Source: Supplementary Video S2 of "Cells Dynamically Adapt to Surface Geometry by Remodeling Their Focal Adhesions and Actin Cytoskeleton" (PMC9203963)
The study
The authors culture cells, mainly primary rat tenocytes (tendon cells) and human mesenchymal stem cells, on flat and textured surfaces and examine cell shape, the actin cytoskeleton and focal adhesions over time.

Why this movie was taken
It is the textured-surface half of a live-imaging pair; the other movie shows tenocytes on flat polystyrene. Here rat tenocytes (passage 4) sit on a tendon imprint, a polystyrene copy of a sectioned porcine tendon, with irregular hills and valleys 5 to 20 µm deep. Cells adhered for 2 h, then received medium with 100 nM SiR-actin, a live actin probe (shown purple/magenta), and verapamil. The grey channel is not described; it is probably transmitted light showing the imprint surface. Single panel, Leica DMI8 microscope, 37°C, 5% CO2, one image every 10 min for 40 h. No clock or scale bar is visible in the frames supplied.

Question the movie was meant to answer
How do the shape, movement and actin organisation of tenocytes on a tendon imprint behave over time?

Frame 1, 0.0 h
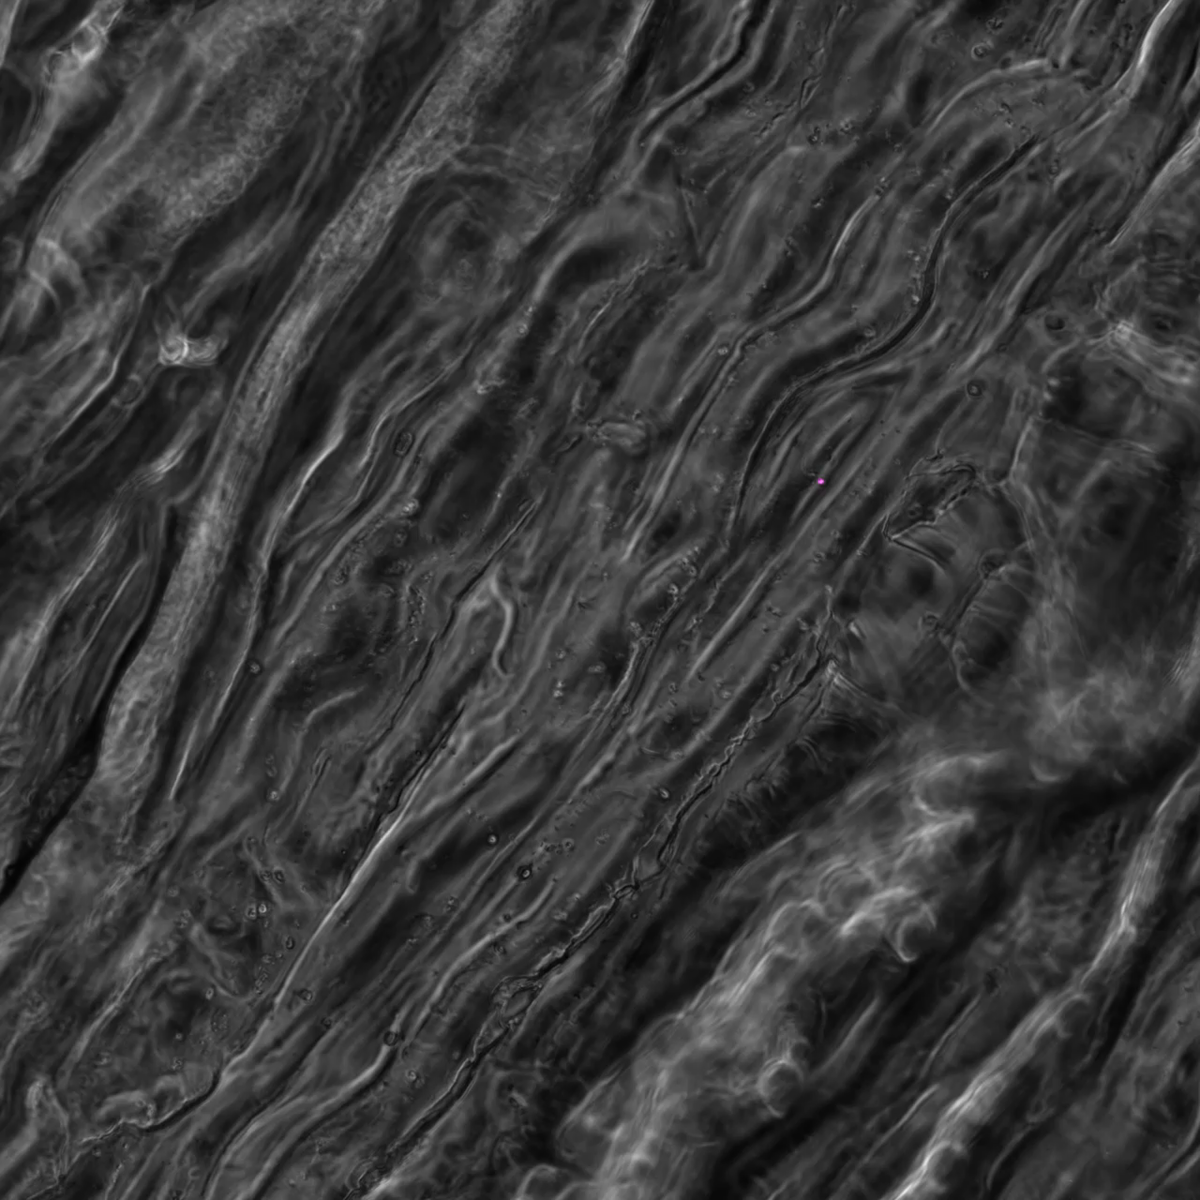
Tenocytes are the fibroblast-like cells that lie in rows between collagen fibres in tendon, where they maintain the matrix and sense its tension. They grip a surface through integrin-based focal adhesions, which anchor contractile bundles of actin and myosin. In other work, fibroblasts on grooved surfaces extend along the grooves, probably because adhesions and stress fibres form and persist more easily in that direction. Here the cells meet the shape of tendon without its collagen or its softness: the wavy, roughly parallel ridges that cross the field are stiff polystyrene copies of fibre bundles, interrupted by less ordered patches. The experiment asks whether this relief alone directs cell shape, migration and actin organisation.

The cells have had about 2 h to attach, yet no actin-labelled cell body or stress fibre can be made out, and the relief hides any cell outlines. SiR-actin, which fluoresces strongly once bound to filamentous actin, appears only as one speck much too small to be a spread cell, possibly a probe aggregate or debris. The probe has probably only begun to enter the cells, with verapamil slowing its export by efflux pumps, so the missing signal does not show that cells or actin filaments are absent. Cell alignment cannot yet be judged.

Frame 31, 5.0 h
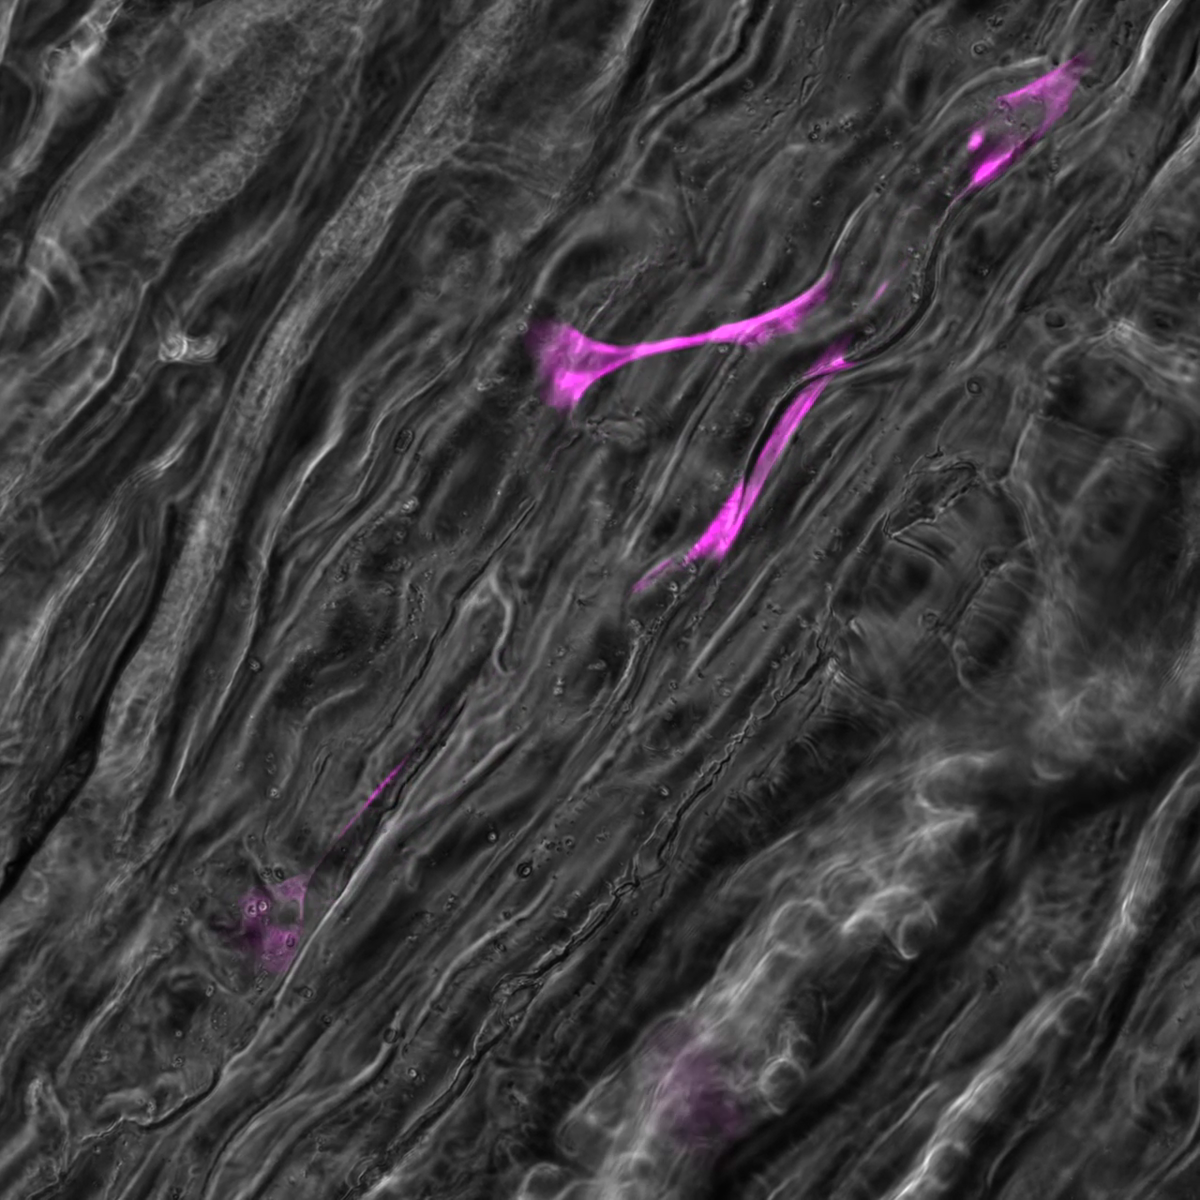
The tenocytes are now spread, polarised and moving, and most follow the relief. As SiR-actin loads, the labelled cells emerge one by one; their brightening mixes probe uptake with any real gain in filaments, so shape is the safer evidence. The central cell is first broad, with actin along its two long edges, then narrows into a spindle lying along a groove. Probably, adhesions aligned with the ridge persist while actomyosin contraction pulls in the sides. Near the lower left, another cell travels down a ridge, leaving a thin tail that is probably still anchored behind it.

Guidance is not absolute. The cell above the central spindle spreads as a polygon, its concave edges suggesting tension between anchored corners. Between 4.5 and 4.7 h, a single imaging interval, it loses its upper corner, and by 5.0 h it stretches obliquely across several ridges as a dumbbell; so abrupt a change suggests an anchor giving way rather than slow spreading. Its far end bends along the local ridge, so it may be regaining alignment. A blurred cell on the tall ridge probably lies outside the focal plane.

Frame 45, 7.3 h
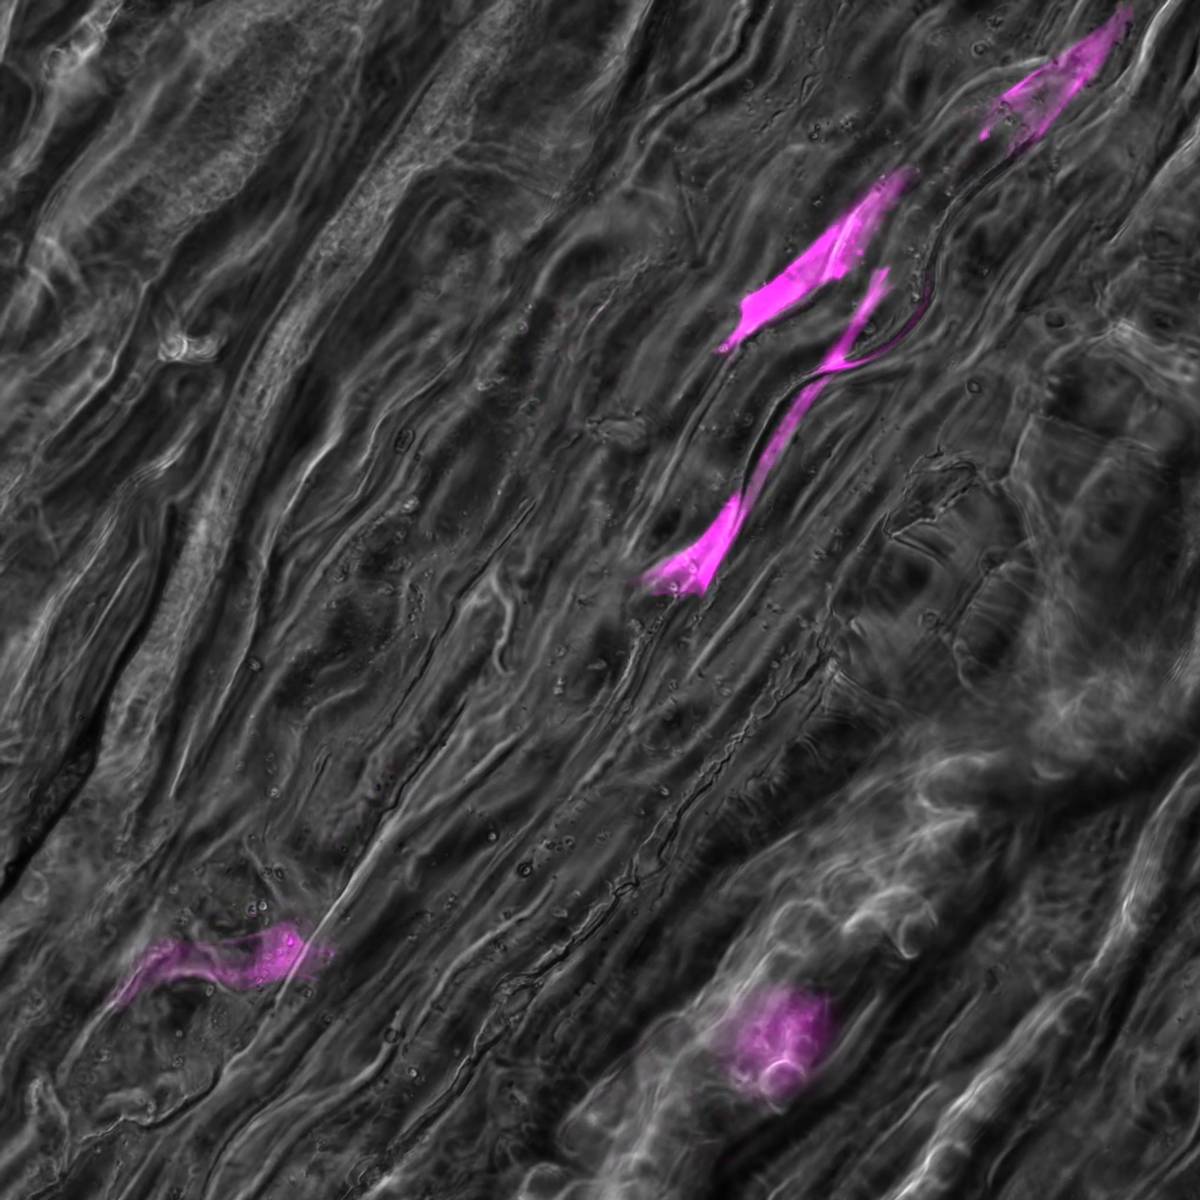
The tenocyte stretched across the ridges resolves a tug-of-war between its two ends, and the ridge-aligned end wins. Its far-side fan narrows first, while the body widens over the local ridge. The remaining arm thins to a strand by 7.0 h and is gone by 7.2 h, leaving a compact spindle along the relief. The slow thinning and then quick recoil suggest that rear adhesions held under actomyosin tension until they gave way, which supports the earlier guess of realignment.

The blurred cell on the tall ridge runs a similar contest. It is drawn into two lobes from about 6.3 h, which look separate at 6.8 h, and by 7.0 h the lower lobe has been pulled into the other, so this was one stretched cell rather than a division.

The central spindle shows that a groove sets an axis but not a direction: its bulk shifts toward the upper end by 5.8 h, then returns and fans out at the lower end, while the upper end forks, one branch following a curved ridge. The top cell advances along its ridge. The lower-left cell instead loses its aligned tail and extends obliquely through a less ordered patch, where directional cues are probably weaker.

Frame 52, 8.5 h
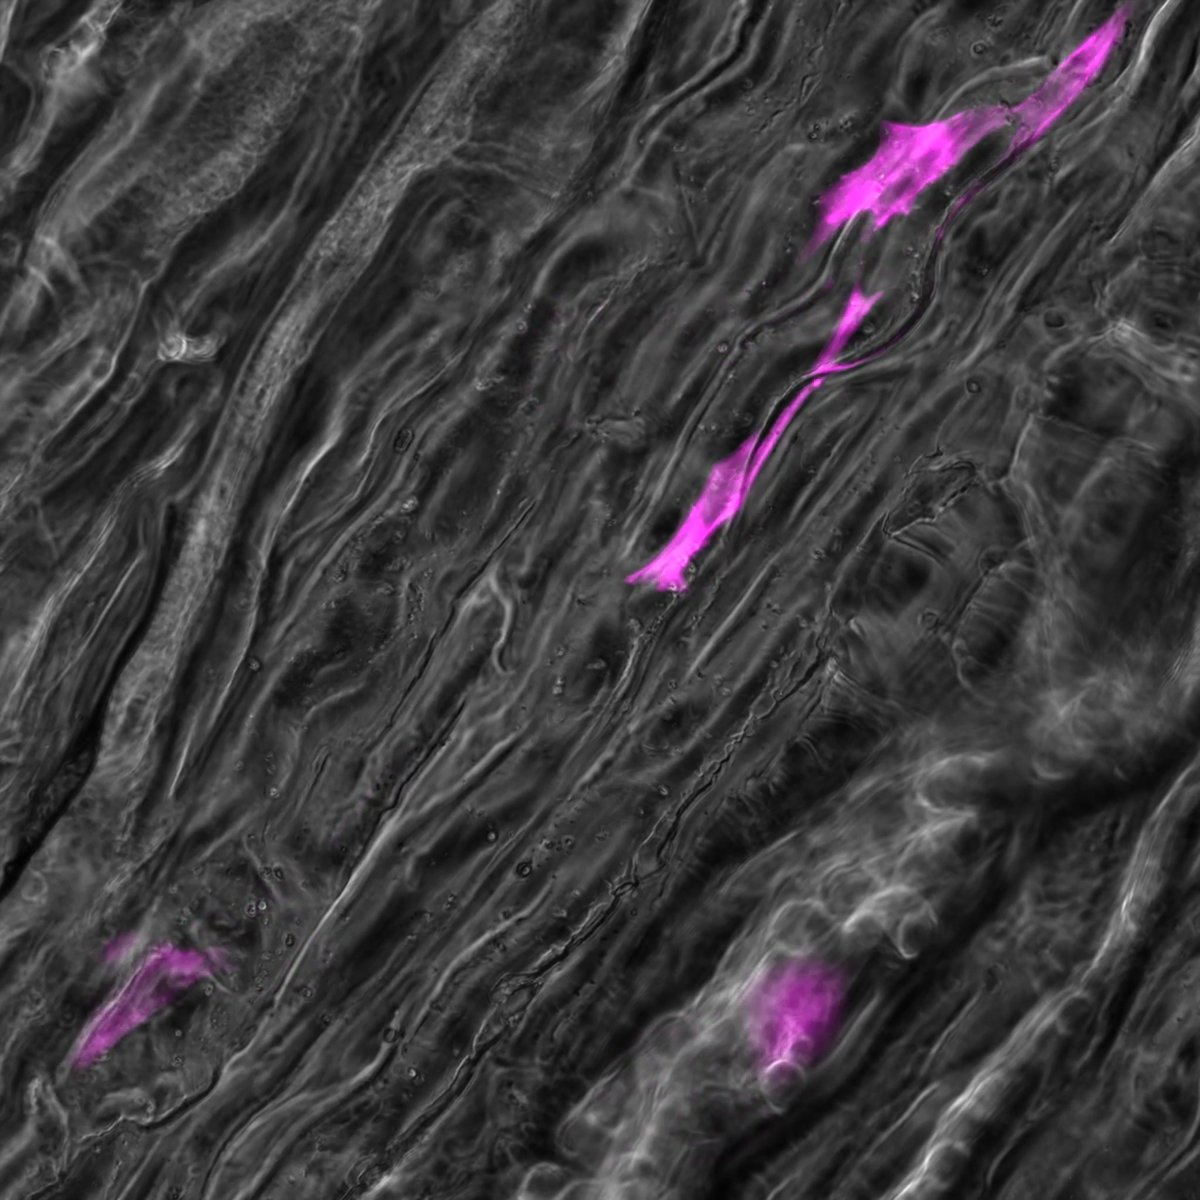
Two tenocytes complete the same cycle: they hold at the rear under tension, then let go. The realigned spindle above the central cell pushes its front up the ridge while its rear stays pinned, drawing out into a tapered tail from 7.5 to 7.7 h. By 8.0 h the tail has released and the body has jumped forward, then broadens and reaches the top cell by about 8.3 h. Its ragged rear edge suggests several small adhesions still holding. The images cannot show whether the touching cells form a junction or merely overlap.

The lower-left cell likewise drops its oblique arm between 7.7 and 8.0 h and shortens along the general ridge direction. Even in this less ordered patch the cross-ridge extension did not last, though the cell soon flares again at its upper end.

The central cell redistributes rather than migrates: its lower fan narrows as the body spreads back up the groove, and its upper tip retracts slightly. The blurred cell barely moves.

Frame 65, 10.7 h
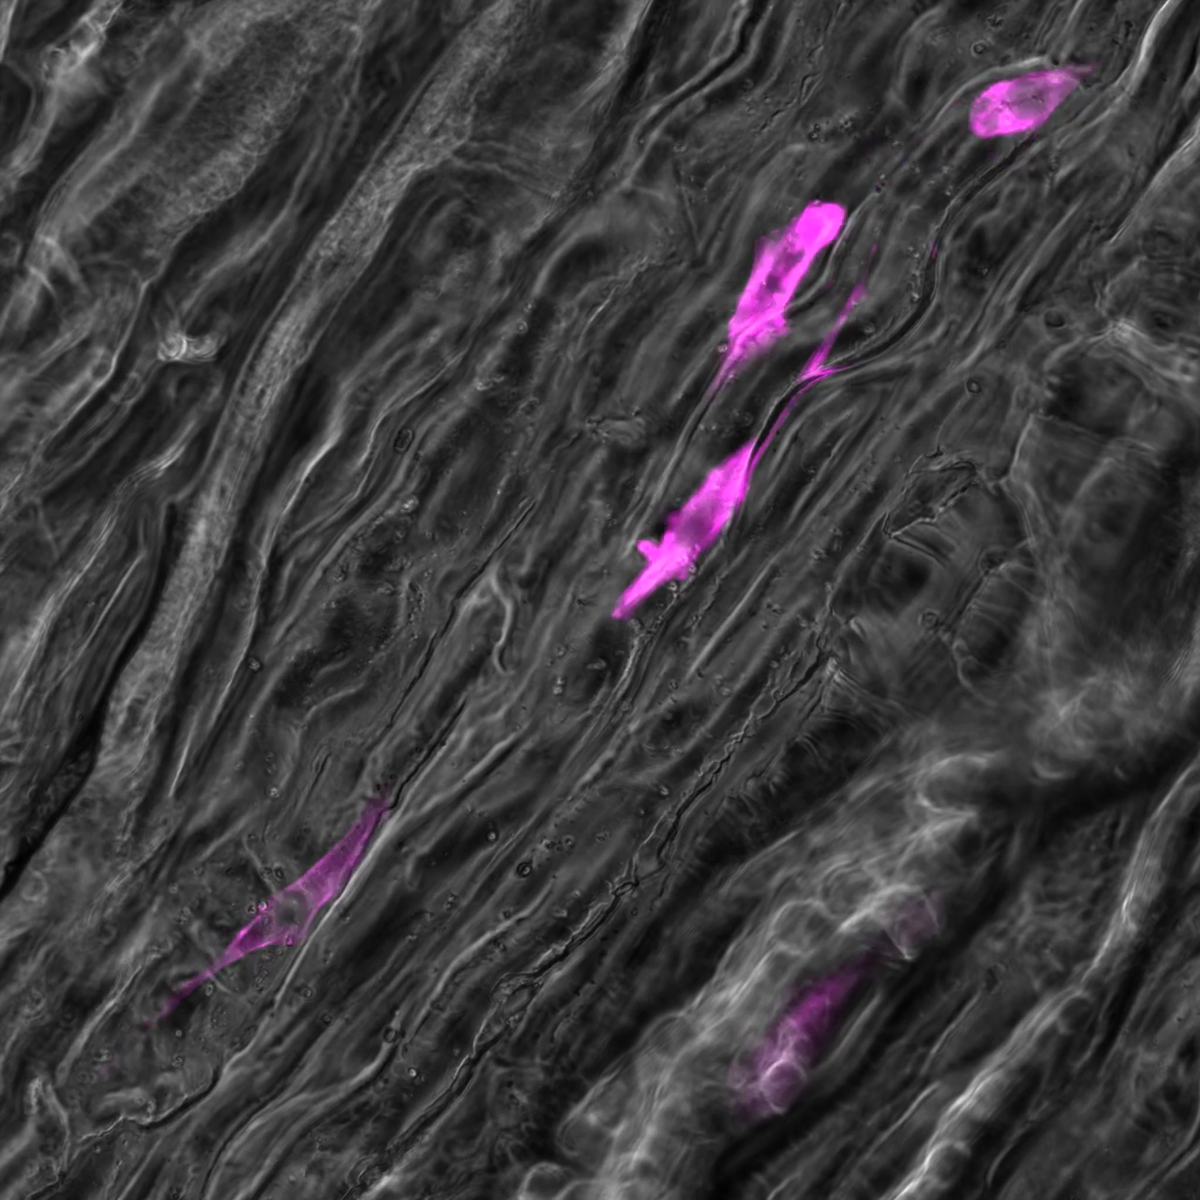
The two upper tenocytes meet, then part, and the realigned one reverses along its own ridge. They still touch at 9.2 h but are separate by 9.7 h, as the realigned cell extends a faint new front back down the relief; by 10.7 h its former leading end has pulled in to a blunt rear. This fits contact inhibition of locomotion, known in other fibroblasts, where touching suppresses protrusion and the cell repolarises, though spontaneous reversal is possible. The top cell first retreats up its ridge, then contracts to a compact oval.

The lower-left cell leaves the disordered patch: its rear releases by 9.7 h, and once it reaches clearer ridges it stretches into a long spindle, supporting stronger guidance there. The blurred cell also elongates along its tall ridge.

The central cell shifts its mass down the groove while its upper arm thins, probably still held at the fork. A short sideways protrusion near its front shows that the groove does not wholly suppress lateral probing.

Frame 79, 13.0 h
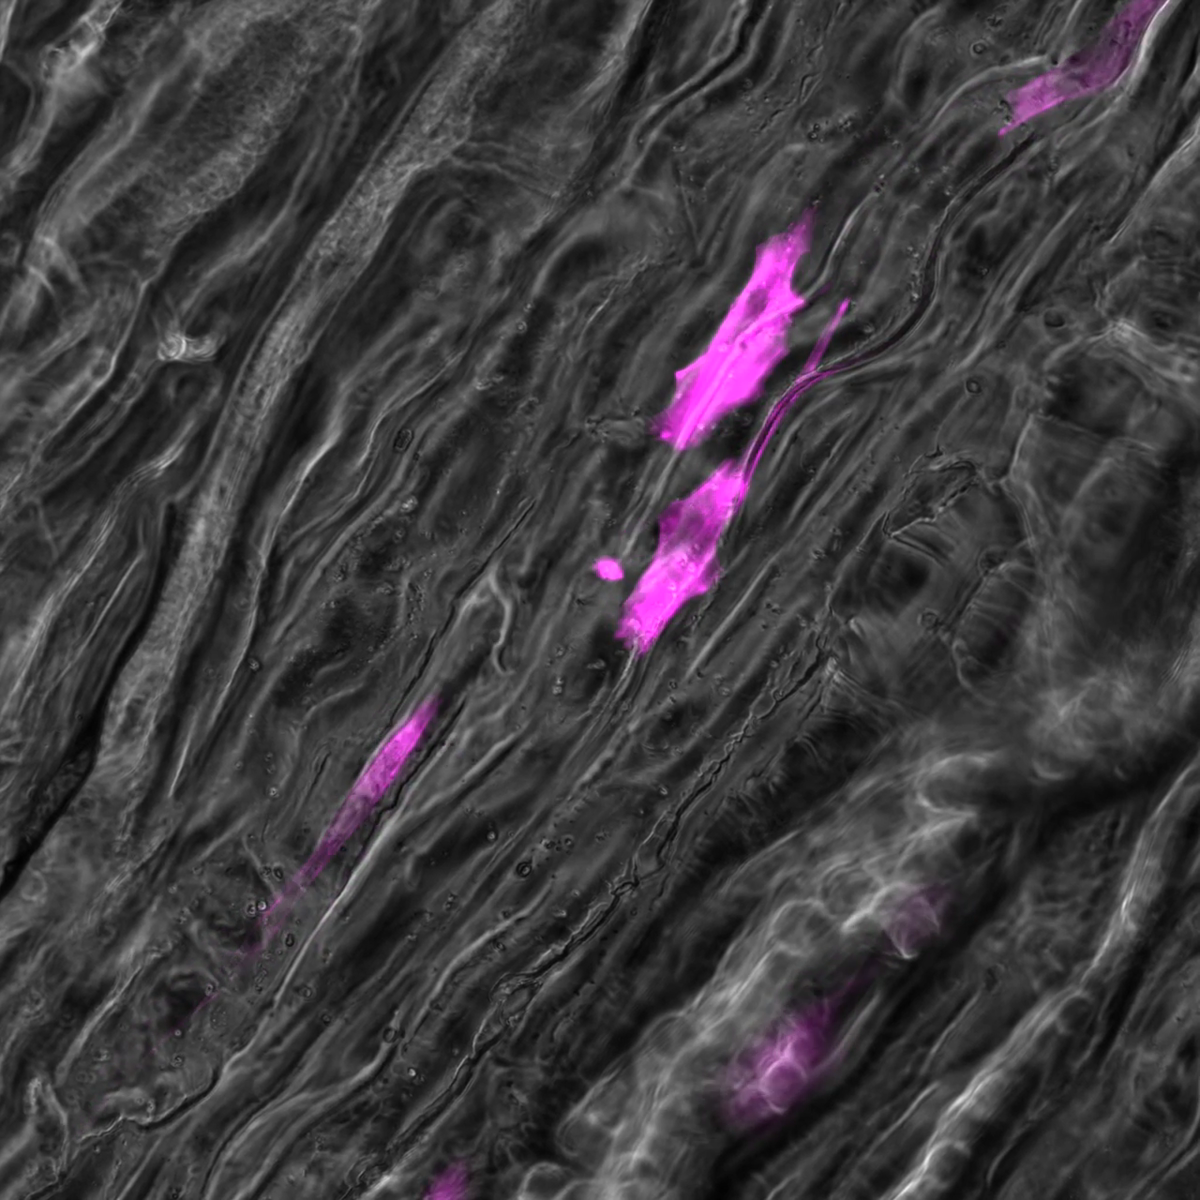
The central tenocyte sheds a piece of itself. Its sideways protrusion rounds into a knob by 11.0 h, stays attached while the cell's lower front broadens, then pinches away around 12.7 h and lies clear of the cell at 13.0 h. This bright, actin-rich body is probably a membrane-bound fragment, though a separate particle carried on the cell is possible. It weakens my earlier reading of the protrusion as lateral probing. The upper arm stays held at the fork, now resolving into parallel strands.

The realigned cell keeps its reversed direction but spreads more than it travels: its front advances toward the central cell while its rear lags as a ragged point. Its actin streaks run along the ridges, suggesting aligned bundles.

The lower-left cell migrates persistently up the clearer ridges, its mass moving ahead of a thinning tail that leaves faint traces, perhaps retraction fibres. The top cell re-elongates around its ridge's bend, largely leaving view. The blurred cell stays put, and another enters at the lower edge.

